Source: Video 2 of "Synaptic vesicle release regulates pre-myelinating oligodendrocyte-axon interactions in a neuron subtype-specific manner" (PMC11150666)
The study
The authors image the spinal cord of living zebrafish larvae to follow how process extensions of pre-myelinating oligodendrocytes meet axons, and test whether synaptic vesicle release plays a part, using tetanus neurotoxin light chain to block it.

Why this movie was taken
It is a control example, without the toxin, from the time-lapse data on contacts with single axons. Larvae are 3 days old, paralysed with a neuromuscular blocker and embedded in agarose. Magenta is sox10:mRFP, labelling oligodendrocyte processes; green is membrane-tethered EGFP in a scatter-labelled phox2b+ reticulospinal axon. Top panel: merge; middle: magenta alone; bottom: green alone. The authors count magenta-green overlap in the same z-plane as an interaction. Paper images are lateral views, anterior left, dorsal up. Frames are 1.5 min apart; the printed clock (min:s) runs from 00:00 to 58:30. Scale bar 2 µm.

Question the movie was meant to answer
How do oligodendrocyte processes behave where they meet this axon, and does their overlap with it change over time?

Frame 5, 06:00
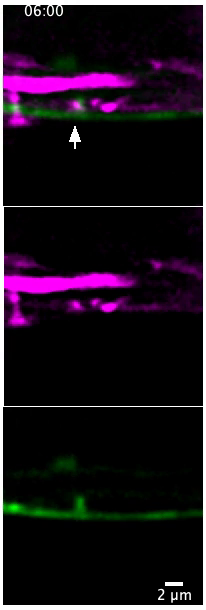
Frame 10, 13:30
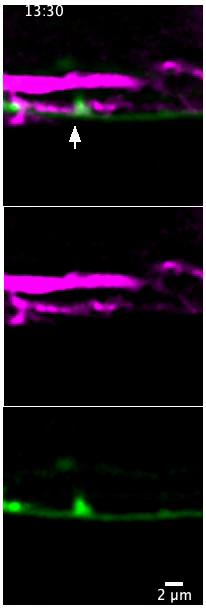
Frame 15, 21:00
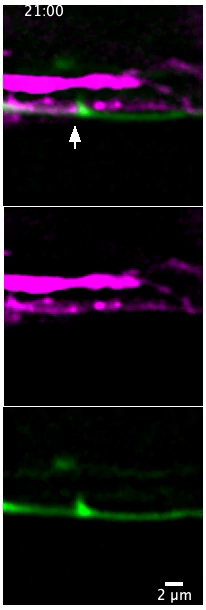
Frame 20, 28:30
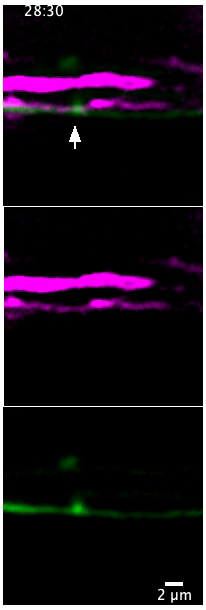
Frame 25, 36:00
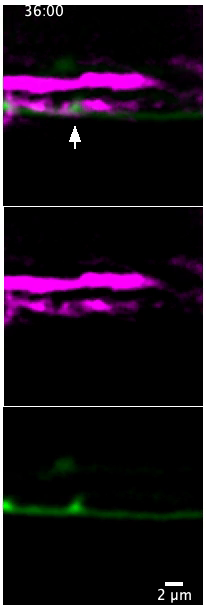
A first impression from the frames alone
Contact persists at one site for about 39 min while the oligodendrocyte membrane supplying it changes form. Seen: from 03:00 to 42:00 sox10:mRFP stays at the protrusion base, weakly at 07:30 and 25:30, while it passes from spot to strand to patches to thin strand and its strongest side switches between posterior and anterior. Inference: a lasting feature of the axon site may hold whichever process is there, or one anchored process may keep remodelling. If processes hand over, a contact lifetime would measure the site rather than one process. Crowding between two nearby strands is the main alternative.

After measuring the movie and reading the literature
Glial contact lasts while its shape changes
In one movie of a living zebrafish spinal cord, glial membrane overlapped one small bump of a nerve fibre for about 40 minutes while its shape and connections kept changing; the movie cannot tell whether one glial process stayed or several took turns, and the paper already presents this as a stable contact.

What cannot be tested comes first: nothing in this file identifies individual processes, so hand-over against remodelling stays open. The count is one site on one axon in one movie.

The axon carries a small varicosity with a side protrusion. Oligodendrocyte membrane overlaps its base in 27 of 27 frames from 03:00 to 42:00 at moderate threshold and in 23 of 27 at a strict one. The overlap is missing in frames 1-2 and 30-33 and returns briefly at 34, 36 and 38, exactly where the authors placed arrows. Bright protrusions without magenta in frames 1, 31 and 33 rule out leaked green light as the whole cause, although some contact frames show correlated channels. Green is stable to 0.3 px in sampled frames; magenta shift estimates are larger late in the movie, and the protrusion itself creeps 1.1 um.

The membrane changes form and side: anterior spot in frames 3-5, almost nothing at 6, a posterior body at 7-9, then strands on both sides. The observation is confirmed.

The interpretation cannot be decided. Base membrane is joined to both sides in 25 of 27 frames at low threshold, 20 at medium and 8 at strict. Only frames 3-8 resemble an exchange. Figure 3C shows processes moving about 0.7 um in 15 s, so in 90 s one could leave a 2 um site and another arrive unseen. A special holding role for the varicosity is not supported here either: its longest run is 28 frames, against 22 and 32 on the two thin-shaft regions just anterior, and 11 or fewer posterior. It sits at the edge of an occupied stretch, so local process density may suffice. I favour a remodelling strand network (about 0.55) over hand-over (about 0.2); both are inferences, and molecular cause is untested.

The paper covers the main point. The movie is captioned as a stable varicosity interaction, Figure 1C plots longer durations at varicosities, and Figure 1B shows another such contact changing form over 52.5 min. Methods define duration by consecutive overlap in a 2 x 2 um region, so the caution that lifetime measures the site is true by definition, while the Abstract speaks of process longevity. Figures 2-4 do not test process identity. The nearest outside paper shows one cell repeatedly ensheathing one axonal domain, with losses between. In Video 1 an intervening-segment contact lasts about 11 frames and later reappears, so the finding repeats in 0 of 1. What remains is a measurement caveat, not a result.

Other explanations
1) Hand-over between processes. For: one candidate episode, frames 3-8: anterior spot in 3-5, nearly nothing at 6, posterior body reaching the base at 7-9. Against: joined to both sides in 25/27 frames at >30; no frame sequence shows an identified process leaving and another arriving. About 0.2.
2) One anchored process that remodels. For: no gap at >50; median frame-to-frame footprint correlation 0.69, against 0.76 at a fixed anterior site. Against: near-gaps at frames 6, 26, 29 and correlations of 0.15-0.32 at several steps between frames 22 and 29. About 0.15. Rivals 1 and 2 cannot be told apart at 90 s: Fig. 3C shows processes moving about 0.7 um per 15 s in controls (read by eye), up to roughly 4 um of path between frames if summed (inference), more than the 2 um site.
3) Passing apposition or blur below resolution. 0.4 um z-steps, 0.215 um pixels, deconvolved. Cannot be excluded, especially in weak frames. About 0.1 as the whole account.
4) Bleed-through as the whole account: rejected. Repeated frames: rejected.

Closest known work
PMC11150666 (source, opened) is nearest: same movie, same long varicosity contact, site-based duration. It does not ask whether one process or several hold the site.
PMC10198724 (passages opened): an oligodendrocyte ensheathes the same axonal domain 2-3 times on average, 72% of domains more than once; sheaths with initiation and loss, domains assigned to single cells, not a continuous contact.
PMC4532789 (passages opened): OPC contacts at axon varicosities and vesicle release in culture; no process turnover in passages read.
PMC7523326 (passages opened): sheath stabilisation by neuron subtype.
PMC8445327, PMC6739339: search abstracts only. Li et al. 2024: only as cited in the source (5-15 min complexes); not opened.
Left as new: only the untested question of process identity behind a long varicosity contact.

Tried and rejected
Bleed-through as whole cause. Repeated frames. Varicosity more persistent than neighbouring shaft in this movie: came out against. Linkage made only by the thick bundle: excluded by narrower bands. Component tracking to settle hand-over: depends on threshold. Channel-shift correlation: not diagnostic. Video 1 as repeat: intervening segment.

